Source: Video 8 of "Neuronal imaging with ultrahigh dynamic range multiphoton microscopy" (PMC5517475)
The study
The authors build an electronic add-on for multiphoton microscopes, called active illumination (AI). It adjusts laser power pixel by pixel by negative feedback and computes sample strength from the detected fluorescence and the laser power. They test it on mouse brain structure and activity.

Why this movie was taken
It is the AI-on recording in a set with two conventional AI-off recordings at lower and higher laser power (Videos 6 and 7). Mitral/tufted cells and dendrites are imaged in vivo through a craniotomy over the dorsal olfactory bulb of an isoflurane-anaesthetised Thy1-GCaMP3 mouse during odor stimulation. Mitral cells were imaged 300–350 µm deep; odorants in the study were amyl acetate and 2-methyl butyraldehyde. GCaMP3 (grey, brighter when calcium rises) is the only signal. Single panel, reconstructed to a linear intensity scale; 3.2 µs pixel time, 150 frames. The legend gives 3.2 frames per second, but 5.2 for the companion videos, so the rate is uncertain. Odor onset and scale are not stated.

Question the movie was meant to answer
How does GCaMP3 fluorescence in cell bodies and dendrites behave over time with odor stimulation, and how are bright and dim structures rendered with AI on?

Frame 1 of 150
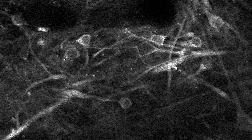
Mitral and tufted cells are the output neurons of the olfactory bulb. From other work, each sends an apical dendrite to a glomerulus, where olfactory nerve axons release glutamate, and spreads lateral dendrites through the external plexiform layer, where granule cells inhibit it. Odor input makes these neurons fire; calcium enters through voltage-gated channels in soma and dendrites, and GCaMP3 brightens, following spiking with a lag. The experiment asks which somata and dendrites respond to odor, and whether dim and bright parts can be read together.

Here the labelled neurons lie scattered among crossing dendrites, some thick and tapering, others thin and branching. Several somata show a bright cytoplasmic rim around a dimmer centre, as expected when GCaMP3 is kept out of the nucleus, a pattern usually taken as a sign of healthy expression. The two large dark areas beside the cells are probably blood vessels, which carry no indicator.

The bright thick dendrites and the dim round somata need not differ in activity: expression level, the volume of process in focus and resting calcium all set brightness. One frame therefore cannot show who is firing. I take it as a provisional baseline, since odor onset is not stated and mitral cells can also fire spontaneously with breathing.

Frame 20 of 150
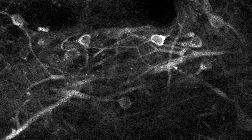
Two neurons have probably raised their cytosolic calcium and kept firing. The soma beside the large vessel brightens by about a third over the first 15 or so frames and stays high to frame 20, roughly 4–6 s in all, mostly in its cytoplasmic rim. The soma at the far edge, by the other vessel, rises by about two thirds to a peak near frame 9, dips at 12 and peaks again at 17–19. Its thin dendrite brightens with it along its whole length, side branch included, as expected if spikes spread from soma into dendrites and admit calcium there.

The triangular soma, the compact soma and the large ring-shaped soma lying between the two stay flat, so neither a change in laser power nor a tissue-wide shift in depth explains these rises. Repeated spiking is more likely than one spike. In the two companion recordings of this field the same two cells also wax and wane early on, but at other moments, which points to spontaneous firing rather than a timed odor response.

The thick dendrite beside the vessel and the soma across it dim over the first few frames; calcium or focus could cause that.

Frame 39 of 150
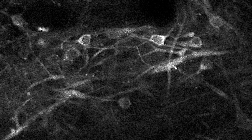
Both spontaneously active neurons are now firing in shorter episodes. The neuron beside the large vessel leaves its plateau within two frames, by frame 22, and then its GCaMP3 rises and falls repeatedly, with peaks near frames 24, 28 and 33 and troughs near 26 and 35, about 1–2 s apart, without regaining the earlier level for long. That is what bursts separated by pauses would give, with pumps and exchangers clearing calcium between them. The far-edge soma falls to about its starting level by frame 24 and produces two smaller rises, near frames 27 and 35–36. Its thin dendrite fades and reappears in step with the soma, so the dendrite follows the cell's calcium rather than drifting in and out of the plane.

The two neurons' episodes do not coincide closely, and the ring-shaped and triangular somata hold steady, so a common cause such as breathing movement is unlikely. Self-inhibition through granule cells or intrinsic burst currents could set the pauses, but neither is visible.

The thick dendrite running into the opposite corner fades slowly; falling calcium or slow drift could explain it. No other cell brightens convincingly, so no odor response is evident yet.

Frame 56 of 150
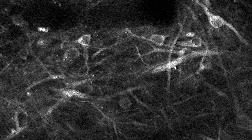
A coordinated response, probably to odor, begins at about frame 53. Faint dendrites across the lower field brighten first, and the neuron across the large vessel climbs steadily from frame 53 to 56, within about 0.6–1 s, in its somatic rim and in both thick dendrites leaving it. Its soma was in view at the same place beforehand, so spikes spreading from soma into dendrites explain the joint rise well. The spindle-shaped process in the lower dendrite field also starts to brighten at frame 55.

The neuron beside the vessel does the opposite. After further bursts near frames 41 and 47–50 it falls by about a third by frame 56, below its earlier troughs, as if its spontaneous firing were cut short. The far-edge soma has been silent since about frame 43. Odor commonly excites some mitral and tufted cells and suppresses others, through granule cells, periglomerular cells or loss of glomerular input; the movie cannot say which acts here.

In two separate recordings of this field the same neuron brightens and the same one dims within about three frames of these. That timing ties the change to the stimulus and makes a chance shift in depth unlikely.

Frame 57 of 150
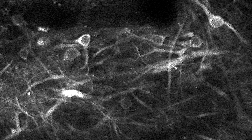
The response spreads strongly into the lower dendrite field. The spindle-shaped process, which began to brighten at frame 55, jumps within one frame, about 0.2–0.3 s, to the brightest signal in view while its shape and place stay the same, as expected if a burst of spikes opens voltage-gated calcium channels along it. Its core reaches the display ceiling, so the peak cannot be read.

Many other processes rise in the same frame: the branch leaving the spindle, the curved dendrite above it, the fine neuropil around them, and, by the other vessel, the compact soma and the triangular soma with its lateral dendrite. Simultaneous activity in so many processes fits shared odor drive better than one cell's private burst.

The neuron across the vessel continues to climb in its soma and keeps bright dendrites, so its burst is continuing. The neuron beside the large vessel dims further, while the ring-shaped soma next to it stays unchanged. Opposite changes in neighbouring cells, with small fixed granules keeping their brightness, argue that calcium and not refocusing is the main cause.

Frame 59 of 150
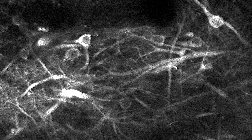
More neurons are joining the response. The spindle-shaped process stays at the display ceiling for another 0.4–0.6 s, while the curved dendrite above it, the fork at its end and the thin branch meeting it brighten in both steps. The surrounding neuropil becomes brighter and grainier. A stepwise climb like this fits calcium entering during repeated spikes, reported by an indicator whose signal builds up over several hundred milliseconds. Shared glomerular input could recruit these processes together, though the movie does not show that they are connected.

By the vessel on the spindle's side, the triangular soma's rim and its lateral dendrite brighten strongly by frame 59, and the compact soma next to it doubles its starting signal. These are new responders, distinct from the neuron beside the large vessel that was active earlier. That neuron remains at its lowest level, so excitation and suppression now run side by side. The neuron across the vessel is near its peak, and the tapered soma below the thick dendrite has begun to rise.

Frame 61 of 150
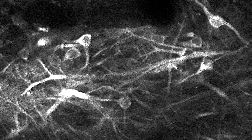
Recruitment continues outward from the first responders. The spindle-shaped structure remains at the display ceiling, now for about a second, and the thick branch leaving its lower side brightens further. In mitral and tufted cells, spikes are known to travel out into dendrites and admit calcium there, so repeated firing would explain this. The fork of the curved dendrite also reaches the ceiling. With several branches converging on it, the spindle may be a cell body or main dendritic trunk rather than a simple process.

Two more somata now respond. The small round soma gains about two thirds between frames 59 and 61, and a thin process on its side facing the spindle brightens with it. The tapered soma below the thick dendrite rises by about a third, and the dendrite leaving it fills in. In both cells soma and process rise together at a fixed position, which calcium explains better than focus.

The triangular and compact somata by the other vessel are still climbing slightly. The neuron beside the large vessel stays suppressed, and the ring-shaped soma beside it has not yet changed.

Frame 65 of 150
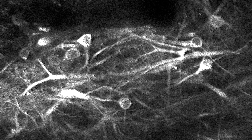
The neurons now show different response time courses. The neuron across the vessel has finished a brief one: its GCaMP3 peaks at frames 60–61 and falls to less than half of its rise by frame 65, dendrites included, about 2–3 s after it began. Firing that stops early, through adaptation or inhibition, would do this. The spindle-shaped structure and forked curved dendrite stay at the display ceiling, so their firing is probably sustained.

The rimmed soma near the thick dendrite is only now recruited. Its tapering process brightens from frame 62 and its rim from 64, roughly 1.5–2.5 s after the first responders. The companion recordings show the same late rise in this cell, so it is a delayed response and not a passing focus change. The tapered soma below and the small round soma keep climbing.

The forked dendrite beside the rimmed soma strengthens in steps, higher at frames 61, 63 and 65 and lower at 62 and 64. This alternation appears as the response develops, so odor-driven firing that comes and goes with each breath is a likely cause. The neuron beside the large vessel begins to recover.

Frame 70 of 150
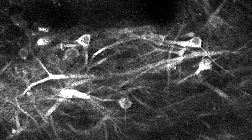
The responding dendrites are probably firing in time with breathing. The forked dendrite near the thick dendrite is stronger at frames 65, 67 and 69 and weaker at 66, 68 and 70, losing nearly half of its calcium rise from one frame to the next. GCaMP3 can follow this: its decay half-time is near 0.13 s at body temperature in vitro (PMC4630588). The two-frame cycle (about 1.6–2.6 Hz, if not undersampled) suits breathing under isoflurane. Such strong alternation was absent from this dendrite before the response, the tissue shows no matching sideways jump, and fixed bright granules do not flicker more, so movement is a weaker explanation.

The tapering process of the neighbouring rimmed soma keeps rising but favours the even frames, although it lies at nearly the same level of the scan. Mitral and tufted cells lock to different phases of the sniff in other work (PMC7378796), so the two may take turns within a breath. The rimmed soma itself roughly doubles its starting signal by frame 68, a clear delayed response.

The spindle holds near the display ceiling. The neuropil has passed its peak, the neuron across the vessel is almost back to baseline, and the far-edge soma remains silent.

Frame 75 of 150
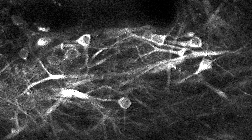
The neuron beside the large vessel, active early and then suppressed, is now firing again. Between frames 71 and 75 its soma goes from a dim patch to a firm bright rim, rising by about a quarter through both phases of the breathing rhythm and matching its highest earlier level. A return this strong about 4–6 s after the response began could be rebound from inhibition or late odor excitation. In the companion recordings the same cell likewise dips and then recovers, so drift into the plane is unlikely.

The neighbouring rimmed soma passes its peak: its tapering process is brightest at frame 72 and has lost about a quarter of its signal by 75. The forked dendrite beside it still alternates, strong at odd frames and weak at even ones, with smaller swings.

The spindle-shaped structure stays near the display ceiling, about 3.5–5.6 s after its jump, so its calcium remains high. The curved dendrite's outer arm and the surrounding neuropil have begun a slow decline, which adapting input or adapting firing could produce. The neuron across the vessel stays near baseline, and the far-edge soma shows no activity.

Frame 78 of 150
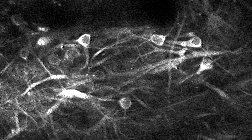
The forked dendrite near the thick dendrite is probably losing its tight lock to the scan rather than slipping out of the plane. After its strong phase at frame 75 its swings shrink at 76–78, as they would if the breathing period is not exactly two frames, so that successive frames begin to sample similar moments of each breath. Its average calcium is also falling slowly.

The neuron beside the large vessel holds its recovered level, with a firm rim and a dark nucleus, so it has probably resumed sustained firing. The tapered soma below the thick dendrite has declined slightly from its peak, and a dimmer nucleus now shows inside it; its calcium remains about twice its starting signal. The rimmed soma beside the fork holds after its fall.

The spindle-shaped structure stays near the display ceiling, now about 4–6.5 s after its jump, and the curved dendrite above it also remains bright. Sustained firing or slow calcium clearance is the likely cause, though saturation would hide a modest decline. The spindle's lower branch and the curved dendrite's arm are stronger at frames 76 and 78 and weaker at 77, so breath-timed activity now favours even frames there.

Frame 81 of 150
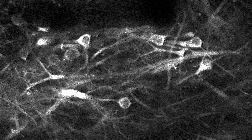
The curved dendrite is slowly losing calcium from its peak while it still pulses with the breathing rhythm. Its outer arm is fuller at frames 78 and 80 and thinner at 79 and 81, and its average is clearly lower than at frames 65–70. The neuropil around it declines and pulses in the same way. The fork stays bright and the spindle-shaped structure still holds near the display ceiling, about 4.5–7.5 s after its jump, so a decline there could be hidden by saturation. Thin processes tend to clear calcium faster than thick trunks because they have more membrane per volume, but weakening input would dim both.

The arm and the neuropil now favour even frames, while the forked dendrite across the field has nearly stopped alternating. This fits a breathing period slightly different from two frames, whose phase slides against the scan at different moments in different processes.

The neuron beside the large vessel keeps its recovered calcium, whereas the rimmed soma next to the fork continues to fall. No soma begins a new response, and the far-edge soma remains silent.

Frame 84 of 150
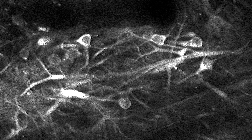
Breath-timed calcium pulses continue in the curved dendrite on top of its slow decline. Its outer arm is thinner at frames 81 and 83 and fuller at 82 and 84, with the even frames holding nearly the same level as at 78, so little extra has been lost in this short stretch. The large, faint ring-shaped soma above the curved dendrite pulses in the same phase, brighter at 82 and 84 than at 83, which suggests that its input is also timed by breathing.

The forked dendrite across the field now favours even frames too, the reverse of its earlier pattern. A sliding phase between breathing and the scan explains a reversal shared by so many processes better than a local change in each.

The spindle-shaped structure remains near the display ceiling, about 5–8.5 s after its jump. That outlasts what GCaMP3's own decay would give after a brief burst, so continued firing or a lasting calcium load is likely, though saturation hides any partial decline. The small round soma drifts down unevenly from its peak. The rimmed soma keeps falling, while the neuron beside the large vessel stays near its recovered level.

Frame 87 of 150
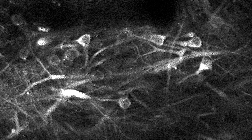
No neuron starts a new response here; the active cells keep pulsing with the breath while they slowly decline. The forked dendrite is strong at frames 84 and 86 and weak at 85 and 87, reversing the odd-frame peaks of frames 65–75. The curved dendrite's arm and the neuropil keep the same even-frame phase. The breathing period is therefore probably close to two frames rather than exactly two, so its phase slides against the scan.

The tapering process of the rimmed soma reverses as well: it favoured even frames before and is now stronger at 85 and 87. It thus stays out of step with the forked dendrite beside it through the whole reversal, which strengthens the idea that the two fire at different phases of the breath. Two processes moving through focus on opposite sides of the plane could also alternate, but the weak alternation before the response argues against that.

The neuron beside the large vessel is slightly dimmer but holds most of its recovered calcium. The spindle-shaped structure stays near the display ceiling, about 6–9.5 s after its jump; its calcium is probably still high, although saturation hides a partial fall.

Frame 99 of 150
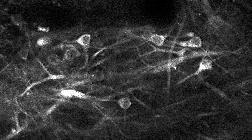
The response is now declining across the field, as firing slows and pumps and exchangers catch up. The fork of the curved dendrite stays near the display ceiling to about frame 91, then weakens and is clearly dimmer by frame 99. The outer arm and the neuropil lose part of their remaining rise over the same interval. The spindle's saturated core shrinks a little, roughly 8–13 s after its jump, so its own decline is only beginning to show. The triangular soma, its lateral dendrite and the compact soma by the other vessel also dim, as does the small round soma. Processes quietening together would be expected if odor drive were ending or cells were adapting; odor offset is not stated, so the two cannot be separated.

The neuron beside the large vessel keeps most of its recovered calcium, and the tapered soma below the thick dendrite declines only slightly. A field-wide loss of signal is therefore unlikely.

Breath-timed alternation continues, strongest in the forked dendrites and the thick dendrite, still favouring even frames. The far-edge soma remains silent.

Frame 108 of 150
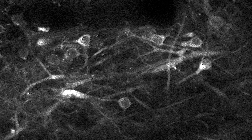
Most responding neurons are returning toward baseline. The curved dendrite's arm is weaker at both frames 107 and 108 and close to its starting signal, with only the fork still fairly bright. The spindle's lower branch follows a similar course, and the neuropil around them is almost back to where it began. The compact and triangular somata by the other vessel fall over the same frames, and so do the small round soma and the thick dendrite. This shared fade over seconds fits firing that tapers off while pumps and exchangers remove calcium.

The spindle's core is still partly saturated, about 10–16 s after its jump, so thin branches only appear to lead it: saturation could hide an equal fall in the core.

The breath-timed alternation shrinks together with the response, as expected if it reflects rhythmic firing rather than rhythmic movement, which should have continued unchanged. The tapered soma below the thick dendrite is the exception: it keeps more than half of its rise and shows a clear rim and nucleus, so it may fire longer or clear calcium more slowly. Bleaching would not spare one cell in this way.

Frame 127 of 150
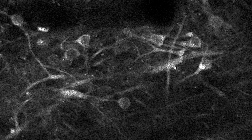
The spindle-shaped structure is clearing its calcium in earnest, as firing slows or stops. Its core is still partly saturated at frame 111, drops clearly by 114, then declines more slowly into a grainy, mostly unsaturated profile by 127, about 13.5–22 s after its jump. The curved dendrite and the neuropil are nearly at their starting levels, and the compact soma has almost completed its recovery.

Meanwhile the far-edge soma, silent since about frame 43, resumes spontaneous activity. It brightens from about frame 116 and peaks near 121–122 and again by 127, with a dip at 124 between. Its thin dendrite becomes traceable down to the fork in step with it, as it did during the cell's bursts early in the movie. Suppression during the odor response, released as that response fades, is a plausible cause, since the companion recordings show the same silence and return. Its last earlier burst ended before the response began, so suppression is likely but not proven. The thin branch at the fork may belong to this cell, or merely cross there.

The neuron beside the large vessel has dropped from its plateau and fluctuates again. The tapered soma below the thick dendrite remains above its starting level.

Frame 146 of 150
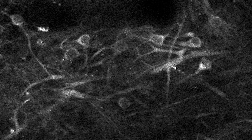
The spindle-shaped structure has probably cleared its response-period calcium and is settling at rest, about 17–28 s after its jump. Its GCaMP3 is still bright at frame 130, drops by 133–137, then wavers around a dim level to 146, close to where it stood before the response. The curved dendrite, its fork and the neuropil are also back near their starting levels, so the response has ended in most processes. The tapered soma below the thick dendrite is the last to recover and stays above its starting signal.

Spontaneous activity is what remains. The far-edge soma produces further rises near frames 128–129 and 138–140, its thin dendrite brightening with it, much as it did before the response.

The small round soma dims smoothly to a faint ring, about its pre-response signal, and the process beside it fades too; the end of its response explains this without any change of focus. The triangular soma ends somewhat dimmer than it began, so mild bleaching or slow drift probably contributes there. A large, faint soma becomes slightly clearer mid-field; drift or a weak calcium rise could do that.

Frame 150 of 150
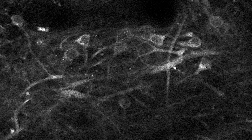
The spindle-shaped structure is at or near rest: its GCaMP3 stays dim and grainy about 18–29 s after its jump, and the curved dendrite beside it is equally steady. The forked dendrite near the vessel has lost its breath-by-breath alternation, as expected once odor-driven firing has ended. No neuron shows a convincing new response.

The far-edge soma is still spontaneously active. At frame 150 its thin dendrite thins and breaks up while the soma dims slightly, which fits the end of another small calcium rise; a thin dendrite's weak signal is the first to sink into the noise.

Overall, the response began near frame 53, recruited cells over several seconds and faded over the following 10–18 s. Some neurons gave brief responses, some sustained, one joined late, and one was suppressed before it recovered. The same sequence at nearly the same frames in two separate recordings of this field makes an odor response far more likely than a spontaneous episode, although odor onset is not stated. Dim somatic rims and thin dendrites stayed readable alongside brighter trunks, though display saturation hid the spindle's peak.

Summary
Mitral and tufted cells carry glomerular input out of the bulb; their spikes admit calcium, and GCaMP3 reports this with a lag. Before frame 53 most cells are quiet, but the soma beside the large vessel and the far-edge soma with its dendrite fire spontaneous bursts. At about frame 53 (10 s at 5.2 frames per second, 16 s at 3.2) a coordinated response starts. The neuron across the vessel leads with a brief rise (53–65). The spindle-shaped structure, curved dendrite, neuropil, and triangular and compact somata follow by 57–59, the small round and tapered somata by 60–61, and the rimmed soma at 64–68. The spindle stays near the display ceiling to about frame 111. Most processes are near baseline by 127–137; the tapered soma recovers last.

The soma beside the vessel falls silent as the response begins, then recovers by frame 75. The far-edge soma is silent from frame 43 and bursts again from 116. Refocusing cannot explain all this: neighbouring cells change in opposite directions, fixed granules keep their brightness, and the field barely shifts.

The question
Largely answered. The same cells rise, and the same two fall silent, at nearly the same frames in the companion recordings (Videos 6 and 7), whose noise and spontaneous bursts are independent. The event is therefore almost certainly locked to the odor, although onset, offset and odor identity are not stated. Matching timing by frame also suggests that this movie runs at the companions' 5.2 frames per second. For rendering, dim rims, dark nuclei and thin dendrites are readable beside bright trunks. Before the response, mean over frame-to-frame noise in the neuropil is about 4.3 here, 2.5 in the lower-power Video 6 and 4.5 in the higher-power Video 7. Video 7 reaches that by saturating in the spindle, fork and somatic rims, and Video 6 clips even more of the field. The spindle also clips in this file's display, so its peak is lost here too.

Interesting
1. Response timing differs by cell: brief, sustained, delayed by about 1.5–3 s, or suppressed then recovering. I am confident in the timing, which repeats across recordings, but not in its cause. Suppressed calcium in these cells often accompanies reduced glutamate input rather than lateral inhibition (PMC8059884). Imaging glutamate and calcium together in these cells would separate the two.

2. Responding processes alternate nearly every frame, strongly only during the response, and two neighbours stay out of step even when the pattern reverses. Breath-timed firing at different sniff phases would explain this; residual movement is less likely. Confidence is moderate, since the rhythm sits at the sampling limit. Faster imaging with recorded respiration would test it.

3. The plateau outlasts GCaMP3's own decay after a brief burst, so firing or calcium load probably persists for seconds. Confidence is moderate, because the spindle saturates and odor duration is unknown. Targeted electrical recording with logged odor timing would show whether spiking outlasts the stimulus.

